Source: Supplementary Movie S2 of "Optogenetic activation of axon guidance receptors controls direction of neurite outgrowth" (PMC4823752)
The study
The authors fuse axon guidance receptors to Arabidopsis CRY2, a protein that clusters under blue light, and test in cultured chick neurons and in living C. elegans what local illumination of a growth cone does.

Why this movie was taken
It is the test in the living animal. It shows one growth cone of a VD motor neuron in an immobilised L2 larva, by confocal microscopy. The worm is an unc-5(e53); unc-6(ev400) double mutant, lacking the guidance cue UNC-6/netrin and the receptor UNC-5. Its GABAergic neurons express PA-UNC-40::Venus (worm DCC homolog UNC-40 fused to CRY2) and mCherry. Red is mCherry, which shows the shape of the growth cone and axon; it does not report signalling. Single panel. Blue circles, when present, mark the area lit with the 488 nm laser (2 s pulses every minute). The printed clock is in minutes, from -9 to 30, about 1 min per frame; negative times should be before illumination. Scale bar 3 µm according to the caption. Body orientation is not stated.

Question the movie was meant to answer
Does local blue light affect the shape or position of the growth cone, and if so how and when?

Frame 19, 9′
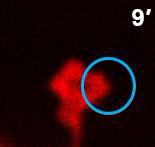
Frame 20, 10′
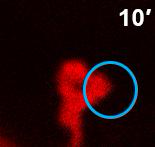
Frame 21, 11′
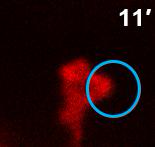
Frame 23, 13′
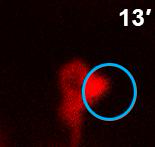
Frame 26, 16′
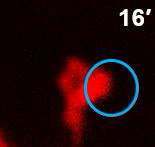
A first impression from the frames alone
Delayed shift of the cone's bulk toward the lit side, without matching sideways reach. The frames show little change in side-to-side balance for about 9 to 10 min of pulsed light. From 10' to 17' the unlit flank narrows and the lit lobe fills. The new balance lasts to 30', while individual protrusions come and go and the lit edge gains little sideways reach. From other work, CRY2 clusters within seconds to a minute. If that holds here, the delay lies downstream, for example in slow accumulation of actin regulators, membrane or adhesion. Inference: local UNC-40 clustering may reposition an unpolarised cone by moving volume and removing unlit membrane rather than by pulling out a leading filopodium. One cone with a pre-existing lobe, a nine-minute baseline and a circle that moved cannot establish cause.

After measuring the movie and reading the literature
Delayed growth cone shift was already plotted
In this one worm neuron the growing tip hardly moved sideways for about nine minutes of local blue light, then shifted about a third of a micrometre toward the light and stayed there; the authors already plot this delay for this very cell, and the claim that the lit edge barely advanced depends on which starting point is used.

A growth cone turns by changing the balance of protrusion and withdrawal around its rim. Here one side of one VD cone, lacking netrin and UNC-5, received pulses of blue light to cluster UNC-40. The first reader saw a lag of nine to ten minutes, then a shift of the bulk toward light without matching reach.

What is missing comes first. There is no unlit 30 min record, no switch of the lit side and no control movie, so cause cannot be tested in this cone. The edge claim also came out against the reader under one fair choice: measured from before light, the unlit and lit edges moved equally (0.39 and 0.41 µm), with a difference indistinguishable from zero. Measured from the first ten minutes of light, the unlit edge leads (0.43 against 0.25 µm). The gap arises because the cone was widening before light and the lit edge gained ground during the supposedly silent period.

The lag itself is real in this one cone. The centroid stayed at 75-76 px through baseline and the first ten minutes, reached 80 px at 10-16' and 84.5 px at 17-30', at six thresholds. That is about 0.35 µm, and it lasts to 30'. From the axon neck, the lean exceeds its baseline only after 17'. Bright filling of the lit lobe is brief, 13-17', and the light spot followed the cone.

The edge pattern did not repeat. In Movie S3, the one other worm movie, end illumination gave a late lit-tip advance, mostly after 54'.

The paper already plots the main finding. Fig S7d gives this cone's centroid minute by minute, with the same flat start, rise and plateau. Fig 5b shows a late rise in the mean of ten cones, and the text says 15 min. Means of ten receptor-free and ten ced-10 cones stay flat, yet 1 of 10 receptor-free cones moved 0.25-0.55 µm toward light for about 15 min, and another moved 0.35 µm away. So group data support a light effect, while a single cone cannot.

Why the response is slow is untested. Receptor becomes enriched on the lit side after 30 min (n=5), but its time course was not shown. A lag between a fast switch and slower actin is known from light-driven PI3K in neurons (PMC3737352).

What remains new is an edge breakdown in one cone that depends on the reference. I score it low. Re-measuring both edges in the existing ten cones and ten controls would settle it.

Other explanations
1) Spontaneous ruffling in this cone (about 20%). For: in the controls lacking PA-UNC-40, 1 of 10 moved 0.25-0.55 µm toward the light from about 7' to 21', then returned, and it had also moved before light; another drifted to about -0.35 µm and was still there at 30'. The first reader's refuting condition is thus met for single cones. Against: group means separate at 30' (P<0.01).
2) Registration, drift or a following light spot as main cause (about 5%). For: the ring follows the cone, and the authors rotated and trimmed images. Against: the edges move by different amounts from the late reference and step correlation is weak.
3) Focus or tilt change (about 5%). For: total signal fluctuates. Against: lasts 20 min, all thresholds.
4) Phototoxic withdrawal (under 1%): the withdrawing side is the unlit one; retraction is reported only with longer light.
Separate question, not exclusive with these: unlit-flank loss as the main mode of movement, about 10%; 0 of 1 in S3 and reference-dependent here.

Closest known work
PMC4823752 (source, opened) is nearest: same cone and same delayed centroid shift, plotted. Left over: only the edge breakdown, in 1 cone.
PMC3737352 (opened, passages): local blue-light PI3K activation in hippocampal growth cones; recruitment takes seconds, F-actin appears to saturate about 10 min later, with no neurite elongation. Same: fast switch, slower cytoskeletal change. Differs: other pathway and cell, no unlit flank measured in the passages read.
PMC3863414 (opened, passages): UNC-40 localisation in HSN is dynamic and random in direction without netrin bias. Differs: no light, other neuron.
PMC11760026 (opened, passages): unc-6 null VD cones are unpolarised for filopodia and F-actin; supports the starting state only.
PMC4302909, PMC11108135, PMC6080949 (abstracts only): UNC-40/UNC-5, Rac and shootin1 control of protrusion; no edge breakdown in the abstracts.

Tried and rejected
Axon-neck reference as main measure: the neck moves about 5 px and the cone was offset before light; tested as a second frame, it gives the same dependence on reference window. Registration jump: weak step correlation. Threshold dependence: six thresholds agree on the frame means. Ring overlay: inpainted; the unlit edge is away from it, but the lit edge is inside it and so less certain. Background cell as landmark failed because its brightness flickers. Edge comparison from 0-9' alone: rejected as the sole basis, because the baseline reference removes it. Search for other optogenetic DCC/UNC-40 work returned only the source paper.

